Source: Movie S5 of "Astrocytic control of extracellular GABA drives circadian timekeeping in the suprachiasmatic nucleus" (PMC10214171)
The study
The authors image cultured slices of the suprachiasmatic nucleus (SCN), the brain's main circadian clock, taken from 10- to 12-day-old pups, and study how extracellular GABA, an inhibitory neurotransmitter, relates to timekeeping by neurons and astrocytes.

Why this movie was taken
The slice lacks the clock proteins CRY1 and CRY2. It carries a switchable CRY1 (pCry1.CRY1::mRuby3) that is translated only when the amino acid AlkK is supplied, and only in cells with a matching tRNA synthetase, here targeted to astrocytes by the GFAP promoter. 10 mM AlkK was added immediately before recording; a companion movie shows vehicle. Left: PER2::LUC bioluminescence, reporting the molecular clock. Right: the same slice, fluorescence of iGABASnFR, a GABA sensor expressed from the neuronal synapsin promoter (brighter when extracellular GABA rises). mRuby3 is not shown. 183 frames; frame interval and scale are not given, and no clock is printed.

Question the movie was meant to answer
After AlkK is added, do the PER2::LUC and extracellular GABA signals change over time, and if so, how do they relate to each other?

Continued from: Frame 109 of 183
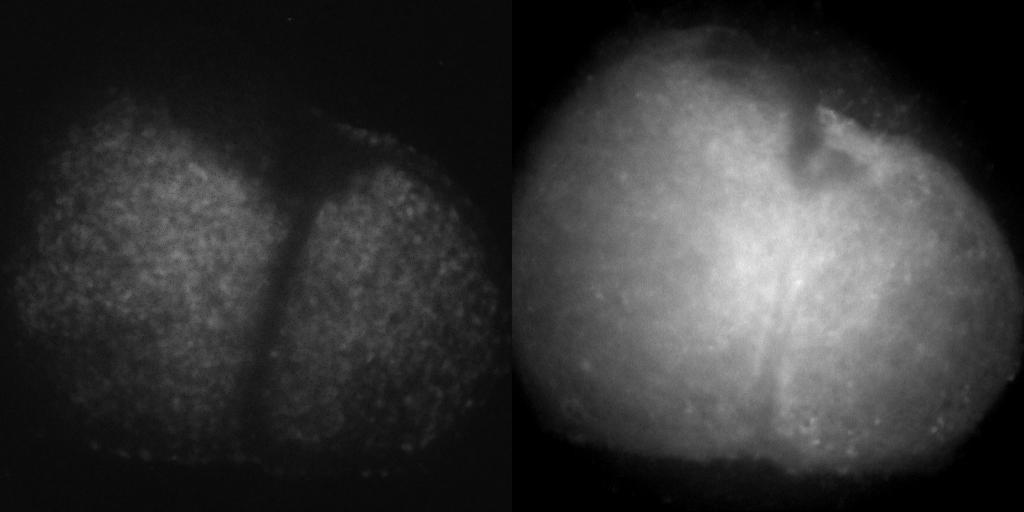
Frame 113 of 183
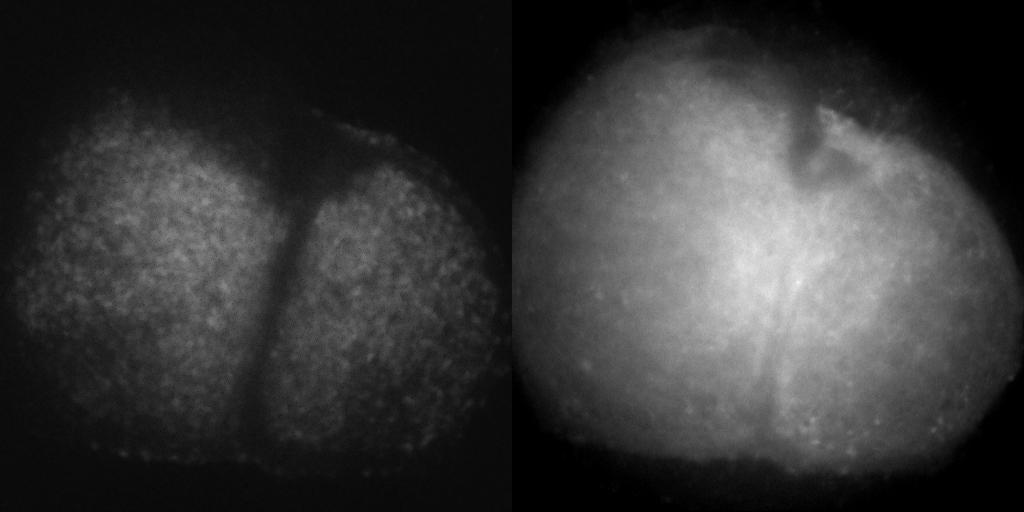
The slice is on the steady part of its second PER2 rise. PER2::LUC climbs a little with almost every frame, most clearly in the left dorsomedial cells and in right-nucleus cells from the cleft into the middle of the nucleus, while ventrolateral cells still lag. Both nuclei repeat roughly the regional pattern of the first rise, so the network probably re-runs an organised sequence rather than drifting back up at random. In astrocytes, CRY1 is probably still low enough for CLOCK–BMAL1 to drive *Per2*; in CRY-less neurons, an astrocyte-dependent signal, perhaps acting through firing and calcium, is the likelier route. If this rise lasts about as long as the first, PER2 should peak around frames 120–125.

Extracellular GABA is level or slightly lower, with any iGABASnFR dimming faint and mostly lateral. That is compatible with easing inhibition as PER2 builds, but over so few frames it adds little to the case for opposition.

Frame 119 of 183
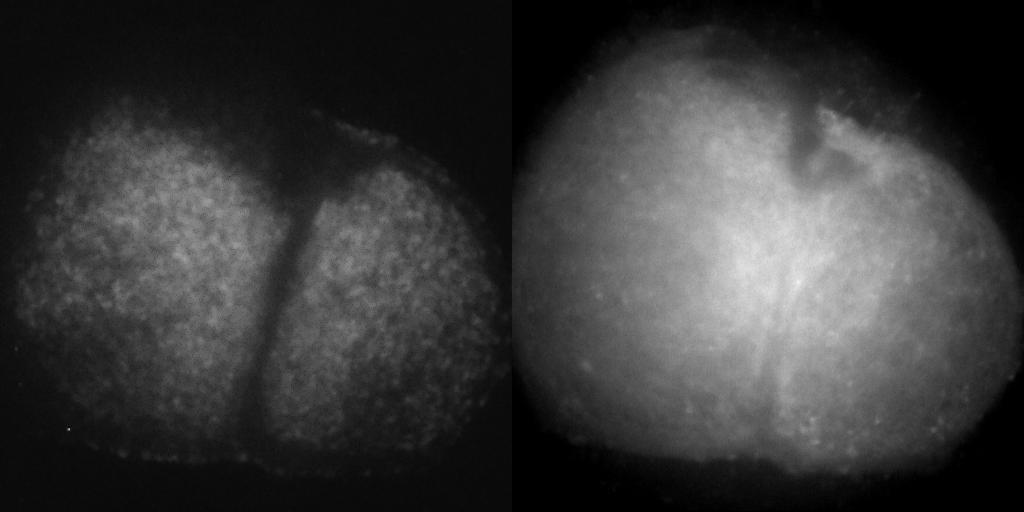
The slice is still adding PER2 on its second rise, but the gains are shrinking, so synthesis and breakdown are probably nearing balance. PER2::LUC brightens by only about 13–15% over six frames in the left dorsomedial and central cells and the dorsal right nucleus, and by about 21–35% through the rest of the right medial and central cells, whose rise runs later; the ventrolateral cells gain but stay low. Both nuclei still rise together, and no region has clearly turned down, so the peak expected around frames 120–125 remains a prediction.

PER2 protein lags its mRNA by hours in SCN cells, so *Per2* transcription may already be weakening while protein still accumulates. In astrocytes, rebuilding CRY1 would be the likely brake. CRY-less neurons cannot use that brake themselves, so their turn would need to come from a changing astrocytic signal.

Extracellular GABA has reached a low plateau: iGABASnFR stays within about 0.7% in every region after its long fall. Low GABA while PER2 nears its high fits opposition, and the coming PER2 fall is the next test.

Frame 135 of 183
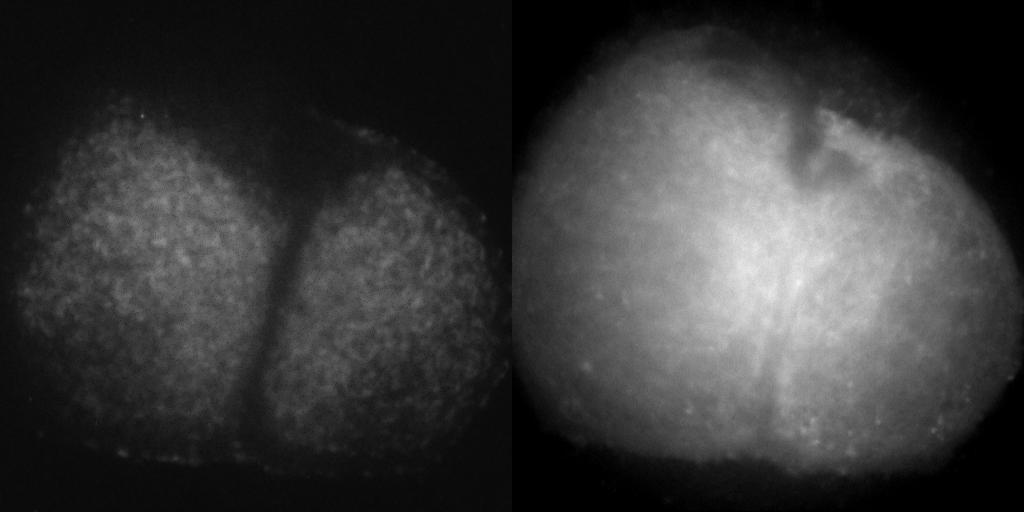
The slice has completed a second PER2 peak and turned down again, so its clock is repeating a cycle. PER2::LUC plateaus near its maximum around frames 119–127, highest at about 123, then falls steadily. The peaks lie about 55 frames apart, matching the trough spacing, which makes a self-sustaining loop considerably more likely than a one-off response to AlkK. Dorsal and dorsomedial cells of both nuclei lose PER2 most, by about 20–25%, while lateral cells lose only about 5%, as in the previous fall. The left dorsomedial cells have slipped below the central cells beside them, so the brightest zone is again moving away from the midline.

Rebuilt CRY1 is probably repressing *Per2* in astrocytes, while neurons without CRY lose drive through an astrocytic signal.

Extracellular GABA rises as PER2 falls: iGABASnFR brightens by about 3–5% in all regions, which bleaching could not cause. The same pairing was seen on the earlier falls, so opposition is now repeated. Reduced astrocytic uptake could raise GABA and help restrain neurons, but the movie shows the timing, not the cause.

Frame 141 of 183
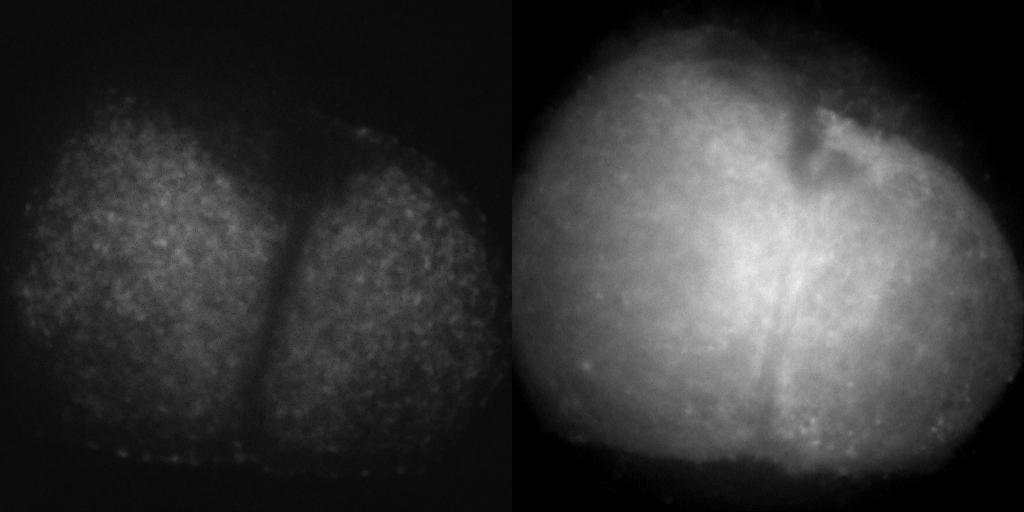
The slice is on the steady falling limb of its third PER2 decline, with breakdown still outpacing synthesis in both nuclei. PER2::LUC drops by 16–27% in six frames, most in the ventromedial and ventral cells of the right nucleus and the ventral part of the left. Left dorsomedial cells, which began to fall earlier, lose about 17% and are now dimmer than the central cells, so lateral and ventral regions are catching up with them. This order recurs from the previous fall, as expected if astrocytes, with rebuilt CRY1, impose a shared but graded time signal on CRY-less neurons. With cycles of about 55–56 frames, the next trough should come around frame 153.

Extracellular GABA holds its raised level: iGABASnFR gains at most about 1%, medially and laterally, so the rise reported earlier is levelling off rather than reversing. GABA staying up while PER2 drops fits opposition, probably with release and astrocytic uptake balanced at a higher set point, but this interval adds little new evidence.

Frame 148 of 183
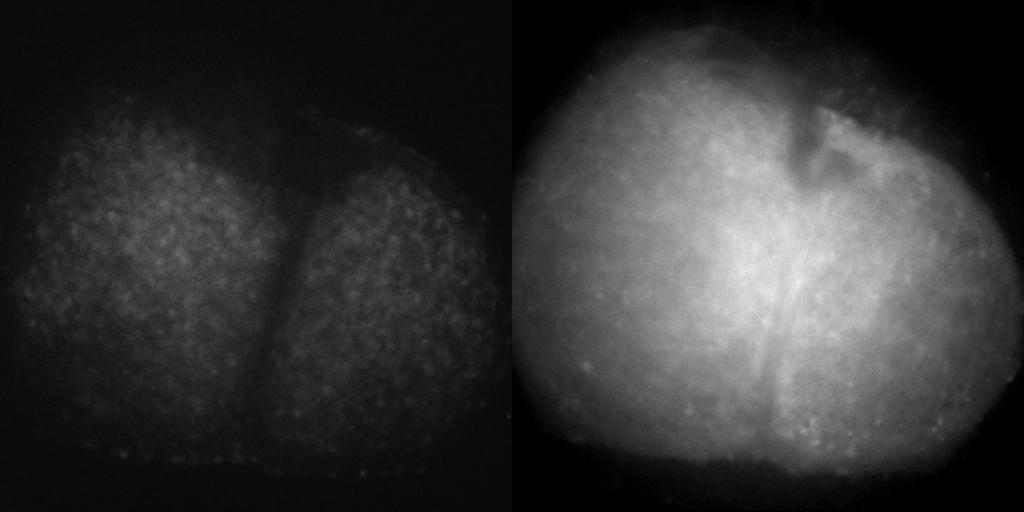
The slice is approaching its third PER2 trough, and the fall is beginning to lose speed. PER2::LUC drops by about 17–28% over the seven frames and is still slipping by 2–3% per frame at the end, so breakdown still exceeds the reduced synthesis, though by less. The loss is plainest in ventral cells and in the right nucleus, while the dorsal and dorsomedial cells of both nuclei, which fell first, lose less and are closest to levelling. Central cells hold the highest PER2 on the left. No region has clearly turned upward, so a trough near frame 153 is likely but not yet shown.

In astrocytes, PER–CRY1 complexes should now be decaying too, which would let CLOCK–BMAL1 restart *Per2* before PER2 protein visibly recovers. CRY-less neurons would still need an astrocyte-dependent cue to follow.

Extracellular GABA stays high as PER2 nears its low: iGABASnFR passes a broad maximum around frame 143 and is otherwise level. This repeats the earlier timing, in which GABA peaked a few frames before the PER2 trough; GABA easing during the next PER2 rise would strengthen the opposition.

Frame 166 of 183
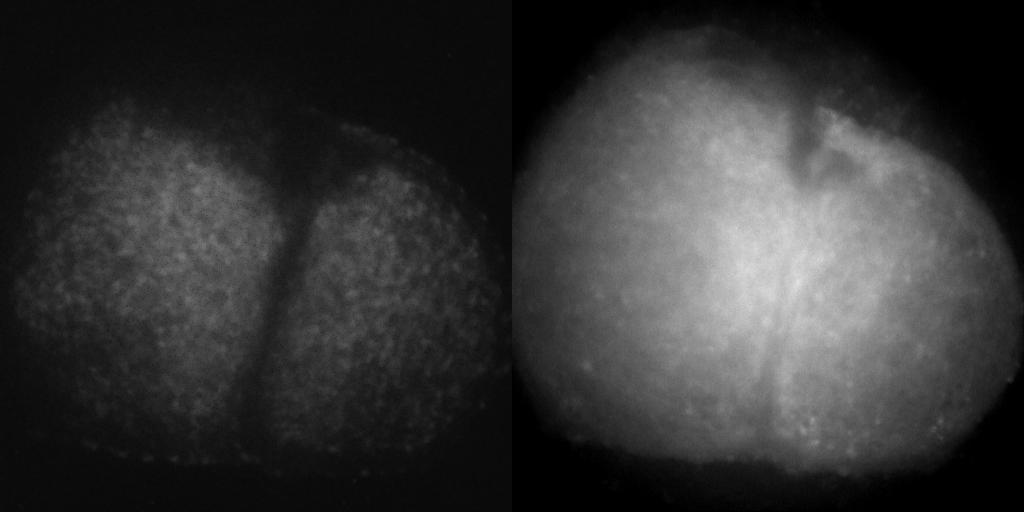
The slice has passed its third PER2 trough and is building PER2 again, so the restored loop is still running well after AlkK addition. PER2::LUC bottoms out around frames 153–155, then climbs in both nuclei. Troughs remain about 56–57 frames apart, as a self-sustaining oscillator should keep them. Dorsal and dorsomedial cells lead: they trough first and have regained most by frame 166, and the brightest zone on the left shifts from the centre back toward the midline, while far lateral cells on both sides lag. Fixed differences in reporter level could not move that peak, so these regions probably differ in phase. Waning CRY1 in astrocytes is the likely release, with CRY-less neurons following an astrocytic cue.

Extracellular GABA falls as PER2 climbs: iGABASnFR dims by about 5–7% in every region of both nuclei, beginning just before the PER2 trough. This is the third rise with such a fall, and the brightening on each intervening PER2 fall rules out bleaching alone. Near-antiphase is now well supported, perhaps through rhythmic astrocytic GABA uptake, though cause remains untested here.

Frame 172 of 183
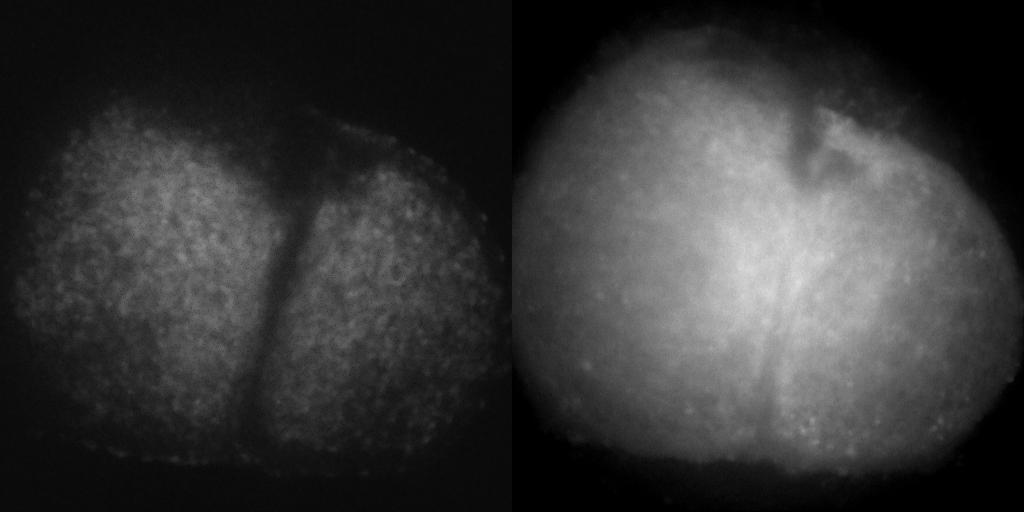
The slice is still building PER2 on its third rise, and cells farther from the midline are now joining in. PER2::LUC brightens by about 18–20% in six frames through the left dorsomedial and central cells and by 25–35% across most of the right nucleus, where the lateral cells that had lagged now climb as fast as the medial ones. Ventrolateral cells gain too but stay low. On the left, the dorsomedial cells rise no faster than the central and lateral cells, so the later regions are no longer losing ground, as expected if they follow at a short delay. No region has clearly turned down. Earlier peaks came near frames 68 and 123, so this one is due around frame 178. CRY1 is probably rebuilding in astrocytes before PER2 protein visibly stops rising, with CRY-less neurons still responding to the previous, permissive astrocytic signal.

Extracellular GABA nears its low point: iGABASnFR slips by about 0.5–1% in every region and is flattening. Lower GABA while PER2 climbs fits the opposition already seen, but this short interval adds little to it.

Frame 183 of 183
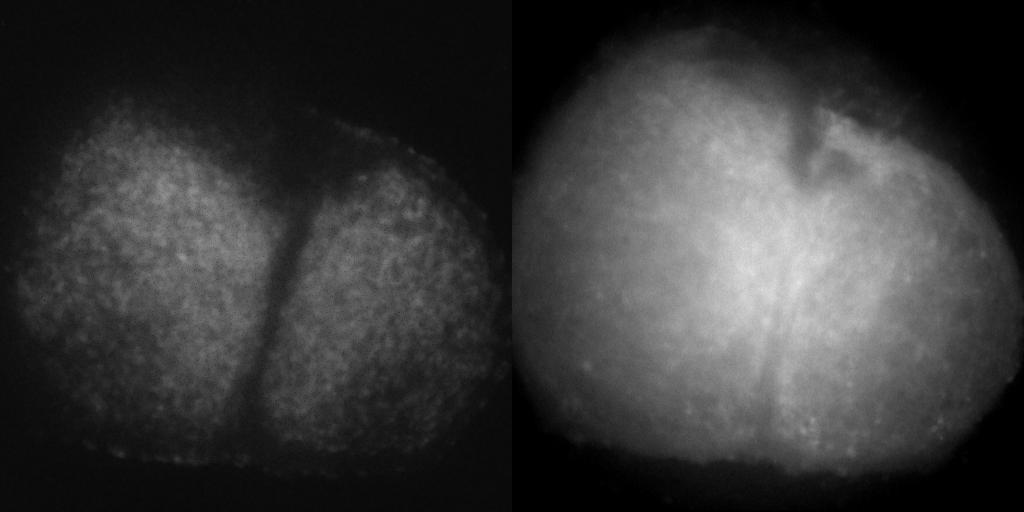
The slice reaches its third PER2 peak and is probably just starting down as the recording ends. PER2::LUC gains more slowly, levels off around frames 179–181, then slips slightly. The dorsal cells of the right nucleus turn down first, the left dorsomedial cells level off at about the same time as the whole slice, and lateral and ventromedial cells are still rising or flat at the end. That matches the order of earlier peaks and the predicted timing, so the astrocytic loop still appears to be setting a shared but graded rhythm. CRY1 has probably rebuilt enough to repress *Per2* in astrocytes, but a full third fall is not shown.

Extracellular GABA turns upward: after a minimum around frame 173, iGABASnFR brightens by about 2–3% in every region by the last frame, slightly before PER2 turns down. Over the whole movie, GABA rises on each PER2 fall and falls on each PER2 rise, by about 4–7% of its level and a few frames ahead of exact opposition. That is small beside the near-halving of PER2 but repeated. The vehicle slice shows neither rhythm, although a single pair of slices cannot show how general this is.

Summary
In the SCN, PER–CRY complexes repress CLOCK–BMAL1, closing a roughly daily loop. This slice lacks CRY1 and CRY2, and AlkK lets only astrocytes translate CRY1; neurons should stay CRY-less. PER2::LUC started high and fell by about two thirds to a trough near frame 41. It then cycled: peaks near frames 68, 123 and 180, with further troughs near 97 and 154. The spacing of 55–57 frames is longer than the 47 frames of the intact slice in the companion movie, as expected if both were sampled about every half hour: in other work, AlkK-switched CRY1 alone gives cycles of about 27.5–30 h (PMC6310849). Both nuclei turned within a few frames of each other, and after the first fall dorsomedial cells led while far lateral cells lagged. Rhythmic CRY1 repression in astrocytes, passed to neurons by a secreted or uptake-based cue, is the likely mechanism. Extracellular GABA changed far less but also cycled: iGABASnFR peaked near frames 38, 89 and 143, with lows near 64, 116 and 173, each swing about 4–7% and present in every region.

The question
Yes, both signals change over time. PER2::LUC falls, then repeats trough and peak (frames 41, 68, 97, 123, 154, 180). GABA moves mostly opposite: iGABASnFR rises on each PER2 fall (about frames 10–38, 64–89, 116–143, and again from 173) and falls on each PER2 rise. GABA turns a few frames early, about seven frames ahead of exact antiphase. The intact slice shows a similar relationship. A slow overall dimming may include bleaching, and some small jumps come from video compression, but neither can make the repeated rises. The vehicle slice, after its first frame, shows a slow PER2 decline of about 30% and a slow GABA drift upward, with no comparable rhythm in either, so AlkK is the likely trigger. Cause is not tested: the movie does not show whether GABA carries the astrocytic signal or follows it.

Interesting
1. Once cycling, dorsal and dorsomedial cells trough, rise and fall about 3–5 frames before far lateral cells, and the left nucleus's brightest zone moves away from the midline on each fall and back on each rise. Astrocytes may restore a spatial phase order to CRY-less neurons; in intact SCN a wave also starts dorsomedially (PMC7616557). Fairly sure of the order; test with single-cell phase maps against several intact slices.

2. The first fall has a different order from the later ones: the dorsomedial cells that later lead held their PER2 longest, and ventrolateral cells fell first. The order may therefore be set by the running network, not by where CRY1 first appears. Moderately sure of the pattern, unsure of the cause; test by imaging mRuby3 alongside PER2::LUC.

3. The first fall takes about 38 frames, against 29–31 for later ones, and it speeds up only after about frame 20. CRY1 may need time to accumulate in astrocytes and to act on neurons. Every later peak also stays below the starting level, by far more than the vehicle slice's slow loss by the same frame for the first peak, so cycling CRY1 probably holds mean *Per2* output down. Moderate confidence; test by varying AlkK dose and washing it out.

